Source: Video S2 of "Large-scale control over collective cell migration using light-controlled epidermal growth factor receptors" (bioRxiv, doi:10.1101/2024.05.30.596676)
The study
The authors use OptoEGFR, in which the intracellular part of the EGF receptor is fused to a membrane-anchoring tag, the fluorescent protein FusionRed and a Cry2-based domain that clusters under 450 nm blue light, switching on receptor signalling. They express it in cultured human cell lines and test how patterned light affects the behaviour of cell sheets.

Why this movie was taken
It is part of the first description of responses to local light, here at a tissue edge. A confluent sheet of human RPE-1 cells (retinal pigment epithelial line) expressing OptoEGFR was filmed after removal of a barrier. Greyscale is the FusionRed channel, which marks OptoEGFR expression and localisation; it is not a direct readout of signalling. Top panel: un-illuminated. Bottom panel: illuminated, with the blue rectangle marking the region given pulses of blue light every 2-3 min. The clock shows hh:mm after stimulation, from 00:00 to 22:00, over 89 frames (about 15 min apart if evenly spaced). Scale bar 100 µm.

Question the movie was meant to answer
Does local light activation of OptoEGFR at a tissue edge change how the cells there behave, compared with an un-illuminated edge, and if so, where and when?

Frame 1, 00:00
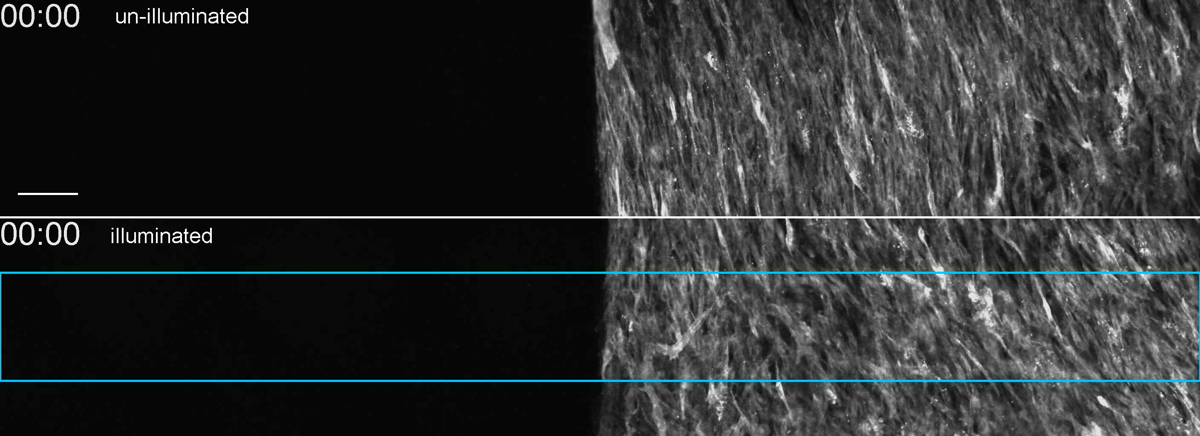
RPE-1 cells form a confluent, elongated, migratory sheet whose members crawl by extending actin-rich lamellipodia while staying loosely coupled to neighbours. When a barrier is lifted, the border cells gain free space on one side, and in epithelia generally they respond by protruding into it and drawing followers along, partly through EGF receptor signalling to ERK, PI3K and Rac. OptoEGFR carries the receptor's intracellular part on a membrane anchor, so blue light rather than ligand should cluster it and start that signalling. The experiment asks whether switching it on in one strip, running from the free space deep into the sheet, changes edge advance, interior motion, or both. The second sheet and the unlit flanks of the lit one serve as comparisons.

At 00:00 both sheets still hold the nearly straight border left by the barrier, and no cells have entered the gap. Cells are packed as spindles, mostly aligned along or obliquely to the edge, so they are not yet oriented toward free space. FusionRed varies from cell to cell, so responsiveness to light may vary too. Inside the future lit strip, cells near the edge are already less uniformly aligned than in the control, a starting difference to remember when judging later reorientation.

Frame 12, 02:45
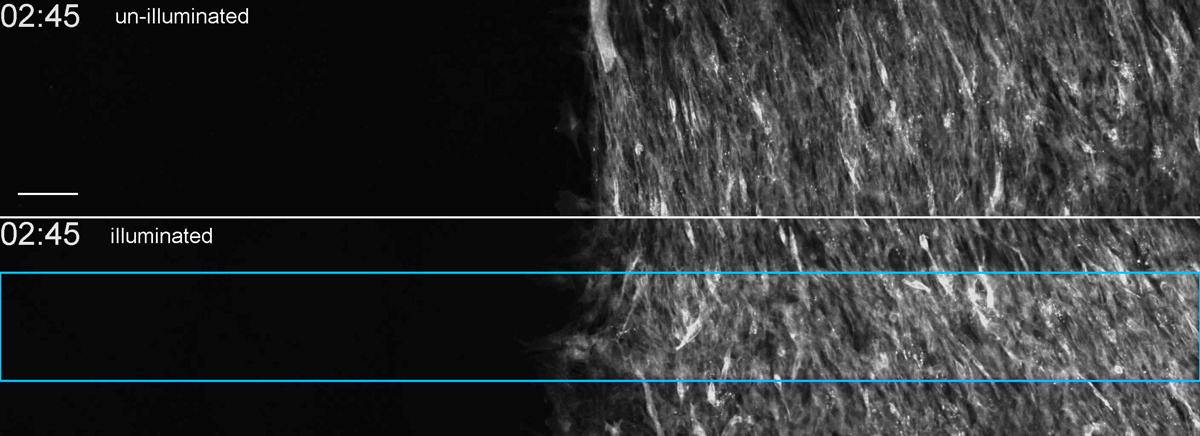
Border cells have begun to invade the free space, and the sheet with the lit strip is doing so along more of its edge. In the strip, broad, faintly labelled protrusions emerge within about 30-60 min; by 02:45 a nearly continuous apron reaches about 80 µm beyond the old border and its finest processes about 130 µm, with cell bodies starting to follow. The control sends out only a few isolated protrusions, while its main cell front hardly moves. Clustered OptoEGFR probably drives Rac- and PI3K-dependent lamellipodia here, since this is too early for growth to explain the advance.

The edge response is not confined to the light: the unlit flank below the strip advances as far, and the one above more modestly. Ordinary outgrowth, scattered light, pulling by neighbours or a pre-existing difference could each account for that.

Deeper inside, unlit cells on both sides glide toward the strip along their long axes, at roughly 2-4 µm per hour from the first hour, while control cells show no net drift. FusionRed rises about 20% in the strip as its dark gaps fill, so cells are probably packing into the light as well as leaving at the edge.

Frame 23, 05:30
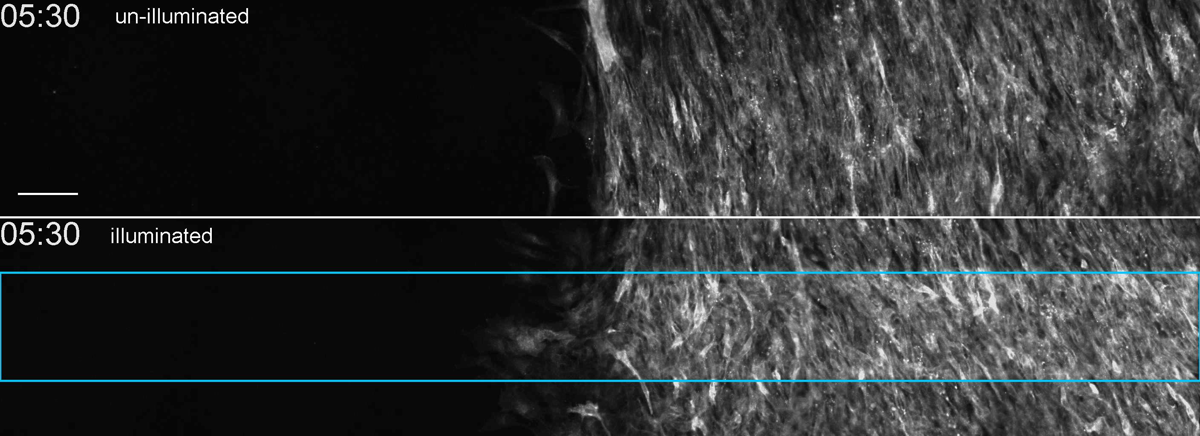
The border cells of the lit sheet are now dispersing as well as protruding: they crawl out flattened and loosely connected, thinning the tissue behind them. In the strip, a leading group reaches about 200 µm beyond the old border, well ahead of its 02:45 position. The dense, strongly labelled front hardly advances, so motility at the margin, probably lamellipodial and Rac-driven, accounts for the gain better than sheet-wide pushing.

In the control, a few border cells escape singly. One becomes a crescent, with a broad leading edge and a thin tail toward the sheet, so free space alone permits polarised migration but recruits few cells. Both unlit flanks of the lit sheet also shed cells, so spread of the response or a looser starting border remains possible.

Deeper inside, cells keep converging on the strip: those above and below it creep toward it at roughly 2.5 and 4 µm per hour. FusionRed there is now about 25% above its start and dark gaps shrink further, consistent with crowding by incoming cells. Cells more than about 100 µm inside the old border show almost no drift toward the gap, so edge and interior respond in different directions.

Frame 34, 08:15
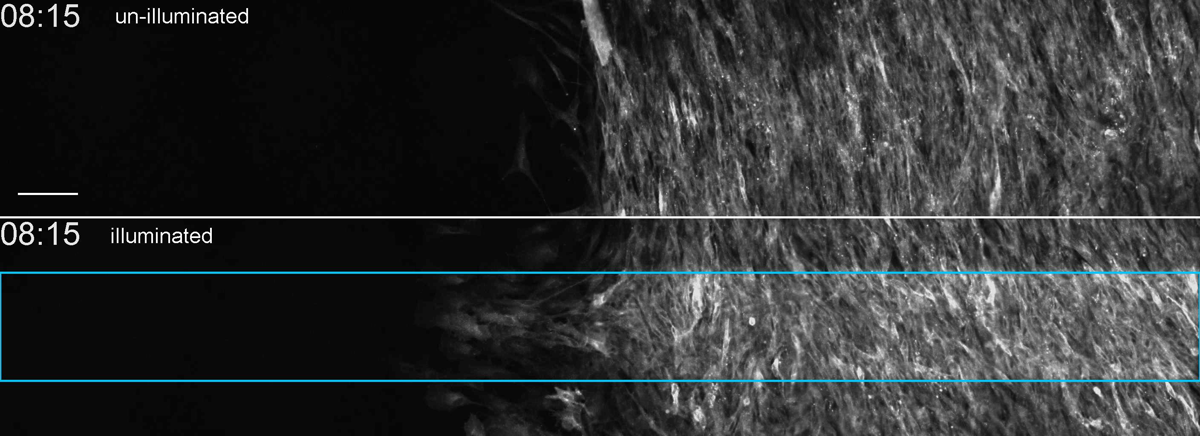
The advance in the lit strip is changing from dispersal of a few leaders into recruitment of cells behind them. The foremost protrusions reach about 300 µm beyond the old border, and elongated, outward-pointing cells now bridge much of the thinned zone between them and the dense sheet. Two strongly labelled border cells show the switch: one turns from lying along the edge to facing the gap with a tail behind, while the other pulls in its rear; each moves roughly 35-50 µm outward. The dense margin is beginning to follow: cells within about 50 µm of the old border now drift outward at roughly 8-12 µm per hour and lose their alignment along it. Sustained OptoEGFR signalling probably polarises these cells, though room vacated by leaders or pulling by them could contribute.

The control front stays put. Its crescent cell crawls about 50 µm farther, trailing a thin tail, so the control differs most in how few cells leave. The flank above the strip gains little, but the one below remains far advanced, so confinement to light is still incomplete. Beyond about 100 µm inside, outward drift fades to almost nothing; there, flank cells instead continue to move sideways into the strip from both sides.

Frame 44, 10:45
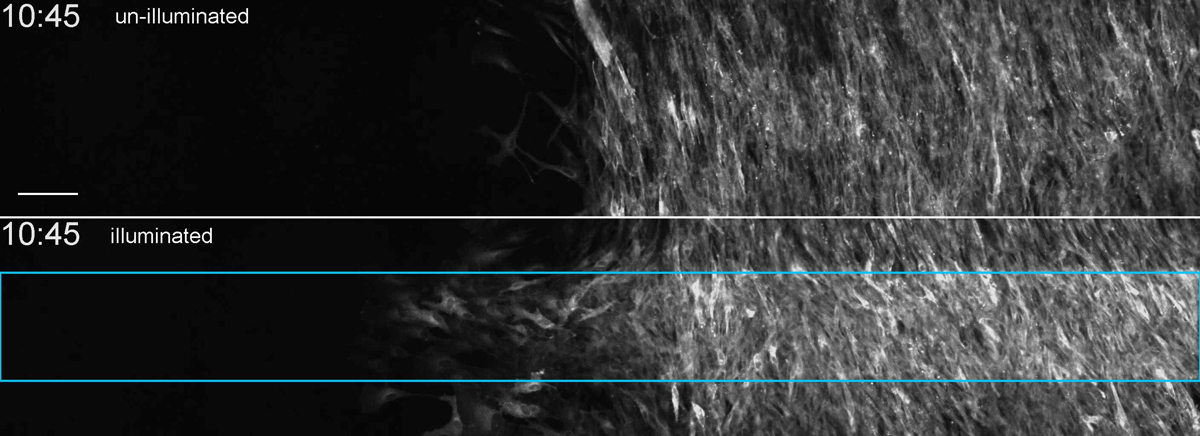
The lit edge keeps advancing by loosening: its cells leave as loosely spaced, polarised crawlers, and cells from beside the strip help supply them. The foremost cells reach roughly 390 µm beyond the old border, some 50-80 µm more in 2.5 h. One strongly labelled follower stretches along its path, holds a long tail for about an hour, then draws its rear outward; another shifts roughly 40 µm. This probably reflects Rac-driven protrusion with slower rear release.

Just inside the old border, the lit margin keeps about nine-tenths of its starting FusionRed, while both flanks have lost almost half and the control about a quarter. Replacements are therefore probably reaching the lit margin. One visible source is the lower flank, where two labelled cells in the gap creep sideways up to the edge of the light. Deeper flank cells keep converging on the strip at about 3-4 µm per hour, and FusionRed there is now about a third above its start, without outward bulk flow beyond about 100 µm.

The control loses a few more cells, which become thin and branched in the gap, while its dense front barely moves. The lower flank matches the strip and the upper one now sends cells outward too, so edge advance is still not confined to light.

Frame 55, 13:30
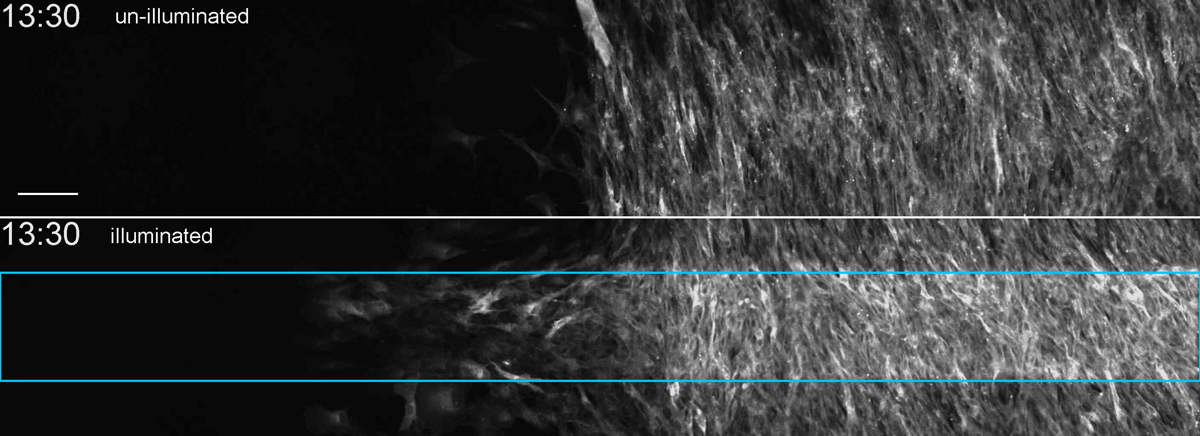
The leading cells of the lit sheet are now travelling persistently as a loose stream. Two neighbouring leaders in the strip crawl roughly 110 µm outward together, and the front reaches nearly 500 µm beyond the old border, so its pace is holding. A follower behind them advances about 75 µm while its single long axis gives way to a branched, star-like outline. It is probably extending competing protrusions, so OptoEGFR activation need not fix one front.

The strip is also taking in neighbours. Two labelled cells that had left from the lower flank cross into the light between about 10:45 and 13:30. Deeper in the sheet, cells on both sides still move toward the strip, now at roughly 1.5-3 µm per hour, and FusionRed there is about 40% above its start. Spindles inside it keep their oblique alignment, so crowding, rather than a wholesale change of shape, is the clearest interior response.

A cell ahead of the upper flank moves about 90 µm, and the lower flank keeps pace, so leaders outside the light travel nearly as fast. The control's dense front stays put, with only a few thin cells in the gap.

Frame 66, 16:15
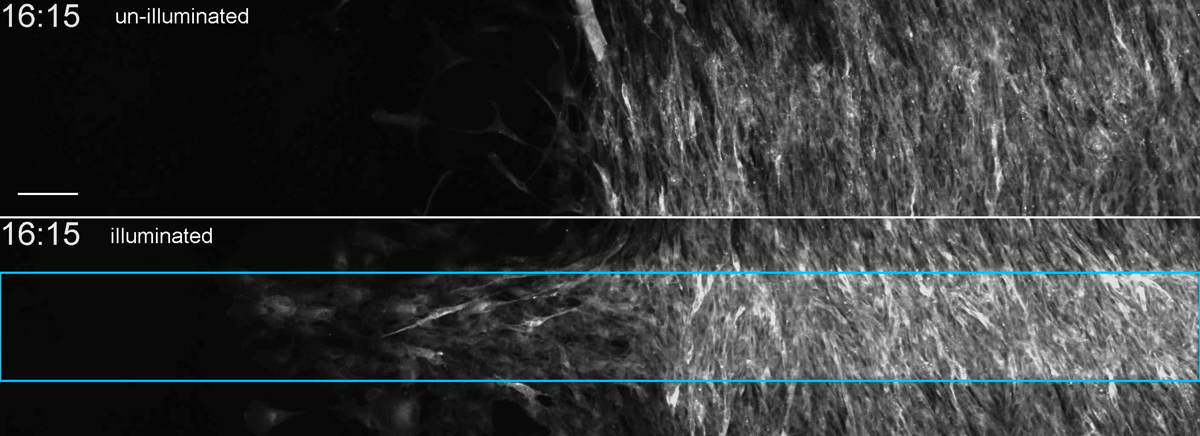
The lit sheet is still streaming outward, and its followers now line up along the direction of travel. The strip's foremost cells reach roughly 600 µm beyond the old border, about 120 µm farther. The star-shaped follower resolves its competing protrusions: it curls into a crescent by 14:30, spreads a fan-like front by 15:00, then thins into an outward-pointing spindle as its body advances about 75 µm. A second labelled cell moves a similar distance behind it, until the two lie nearly end to end. It may be following by contact, or both may be sharing a path.

Cells from the upper, unlit flank curve into long, oblique arrays leading toward the strip, and another lower-flank cell in the gap crosses into the light between about 14:15 and 15:45. This favours attraction or pulling by lit neighbours over scattered light, without excluding it. Deeper inside, lateral inflow continues at about 2 µm per hour and the strip becomes more strongly labelled, still without outward flow far from the edge.

In the control, one lone cell seems to crawl about 100 µm while the dense front holds. Unlit escapees can therefore match the lit pace, so OptoEGFR probably acts more on how many cells leave than on their speed.

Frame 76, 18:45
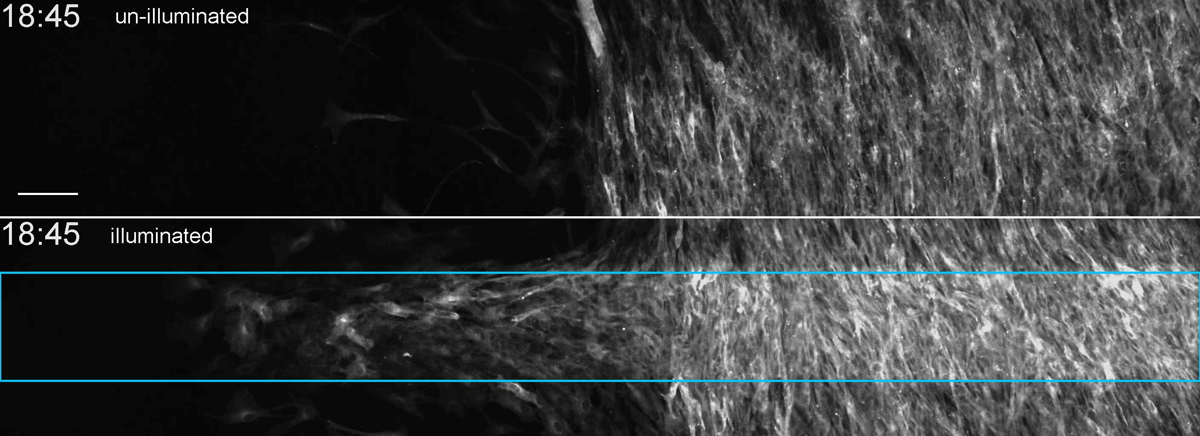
The lit stream keeps advancing as its cells repeatedly rebuild their polarity. The foremost cells now reach about 700 µm beyond the old border, another 100 µm, so pace holds. The long spindle follower branches by 16:45 and withdraws its thin front process by 17:30, yet its body keeps moving outward, roughly 80-90 µm in all. Sustained OptoEGFR signalling thus seems compatible with flexible fronts, probably through turnover of Rac-driven protrusions. The cell behind it covers only about 50 µm and their end-to-end line loosens, weakening the case for tight following. Two other cells each advance about 110 µm and converge.

The strip now leads its lower flank by about 70 µm, after near parity earlier, and that flank's gap is emptying while the strip's fills. Upper-flank arrays still bend into the strip, so outgrowth is becoming more focused on the light.

The control's dense front holds. Its lone cell, fan-fronted and tailed, crawls about 75 µm, again suggesting OptoEGFR affects recruitment more than speed. Deeper in the sheet, lower-flank cells still enter at about 2 µm per hour, but movement just above the strip has stopped. Cells there may now be crowded, as the strongly labelled zone has spread past that edge of the light.

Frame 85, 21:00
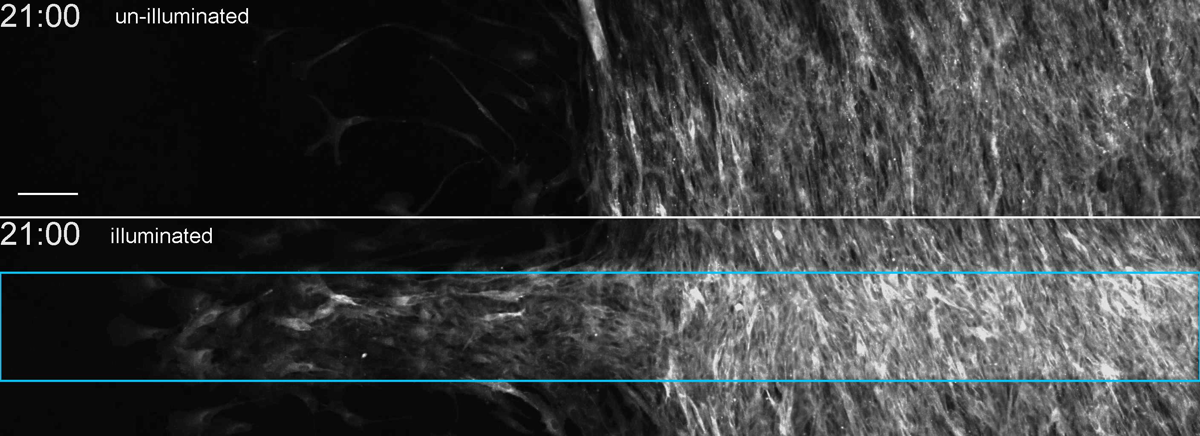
The lit sheet keeps streaming outward, and cells within it now hold a chain. The strip's foremost cells reach about 800 µm beyond the old border, roughly 100 µm more in 2.25 h, so the pace holds. The two strongly labelled cells behind them meet end to end by 19:30; the front one changes from a lobed outline to a broad wedge, the rear one draws in its long tail, and they travel about 80-90 µm together, still touching at 21:00. This supports contact-guided following more than the looser pair before, although a shared path could produce it too.

The control's lone cell loses its single fan, becomes three-armed by 20:00 and advances only about 20 µm, probably because its protrusions compete. This tempers my claim that OptoEGFR affects recruitment more than speed: it may also help sustain persistence.

One upper-flank cell gains about 55 µm, and the stream now fills the strip more densely than the sparse flanks. Near the old border, cells of the lower flank bend up into the strip as a curved bundle, leaving bare space beside it. Deeper inside, inflow next to the strip has nearly ceased while its FusionRed stands about 65% above the start, so the lit tissue may be too crowded to take in many more cells.

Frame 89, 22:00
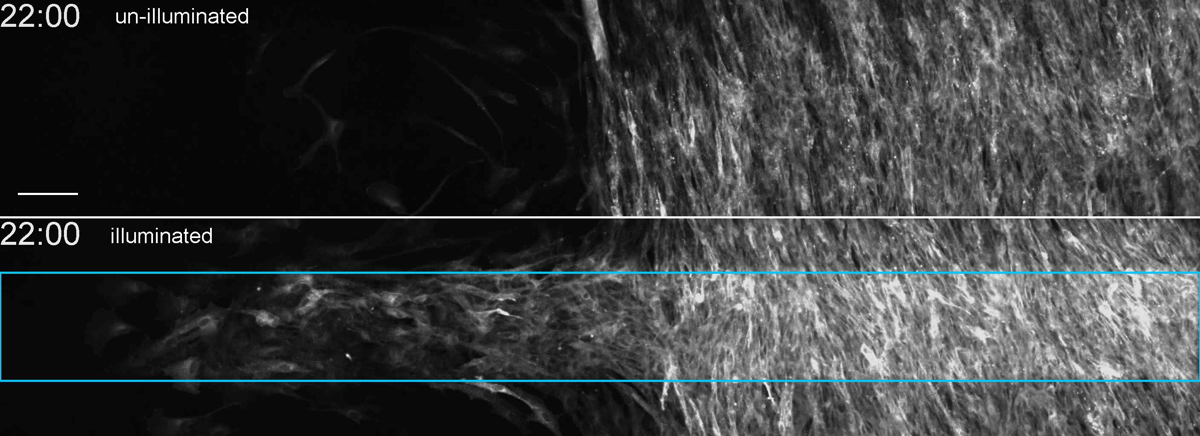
The lit sheet is still streaming outward at 22:00, but contact between its cells proves temporary. The foremost cells gain roughly 40 µm in the hour, reaching about 850 µm beyond the old border, so their pace holds. In the labelled chain behind them, the leading cell pulls away from its neighbour from about 21:30, advancing about 50 µm while the neighbour covers only about 20 µm and becomes forked. This weakens the contact-guided following I favoured at 21:00: these cells probably touch, share a path briefly and then move independently.

In the control, the three-armed cell barely moves. Another cell spreads a fan and creeps about 20-25 µm with its long tail still anchored, and the dense front holds.

Over 22 h, local OptoEGFR activation accompanies two movements: denser, sustained outgrowth at the edge, and sideways convergence of unlit cells into the strip deeper in, strongest in the first half. Control cells do neither to a comparable extent. Migration in the flanks, the initial alignment difference and the single control still limit how much of the edge advance can be assigned to light; the convergence, aimed at the strip from both sides, is harder to explain otherwise.

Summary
RPE-1 cells crawl by protruding and retracting their rears, and a freed edge gives border cells room to leave. Blue light clusters OptoEGFR, which should start receptor signalling without ligand; signalling was not imaged. Both borders were nearly straight at 00:00. By 02:45 lit border cells had extended a broad apron about 80 µm, while the control had only a few protrusions. At 05:30 leaders were dispersing, and by 08:15 followers were turning outward behind them, with the margin drifting outward at 8-12 µm per hour. The lit cells then became a loose stream, reaching nearly 500 µm at 13:30, 700 µm at 18:45 and about 850 µm at 22:00, roughly 40 µm per hour. Individual cells repeatedly rebuilt their fronts, and contacts were temporary. Outward flow faded about 100-130 µm inside the old border for most of the movie. Deeper in, unlit cells on both sides moved into the strip at about 2-4 µm per hour from the first hour until about 13:30, then more slowly, while FusionRed there rose about 65%. Control cells showed no such drift and their label rose about 6%. The control's dense front hardly moved, although scattered escapees got roughly 500 µm out.

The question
Largely answered, with limits. At the lit edge, outgrowth is far more populated (05:30 onward) and farther-reaching (18:45, 22:00) than in the control. Deeper in, neighbours converge on the light from opposite sides, which a tilt in the sheet or a looser border would not predict; this is the best evidence that the effect is local. The edge advance is harder to assign: the unlit lower flank nearly matched the strip until about 15:00, the lit sheet was less uniformly aligned at 00:00, and there is one control. Unlit edges also advance normally: in the companion disc movie (Video S5) the radius grows about 19 µm per hour in darkness and 34 in light. Light therefore seems to strengthen and focus outgrowth rather than permit it.

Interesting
1. FusionRed brightens across the deep lit strip by about 20% by 02:45 and 65% by 22:00. Convergence is a likely cause: the measured inflow would add roughly 40% more tissue, leaving part unexplained, perhaps by cell thickening or receptor accumulation. Light acting on FusionRed alone is unlikely, because in the inhibitor movie (Video S7) the lit spot does not brighten with gefitinib or with the PI3K inhibitor PI-103, yet does with MEK or Akt inhibitors. Test: count nuclei and add a volume marker.

2. Unlit cells steer into the strip from both sides, along their long axes deep in the sheet and across the light's boundary in the gap (10:45-15:45). Contact, pulling or a shed ligand could guide them. In Video S7 spots still brighten with TAPI-1, which blocks ligand shedding, and with N-blebbistatin, which blocks myosin II, so neither seems essential. Confident of the movement, unsure of the cue. Test: mix in cells lacking OptoEGFR, and block cadherin adhesion.

3. The stream covers a large new area, yet the lit margin keeps most of its label while both flanks' margins lose almost half by 10:45. The flanks probably feed the stream sideways, aided by spreading or division. Inflow beside the strip nearly stops after about 18:45, perhaps from crowding. Moderate confidence, because mixed labelling hides most single cells. Test: track nuclei, with and without division blocked.

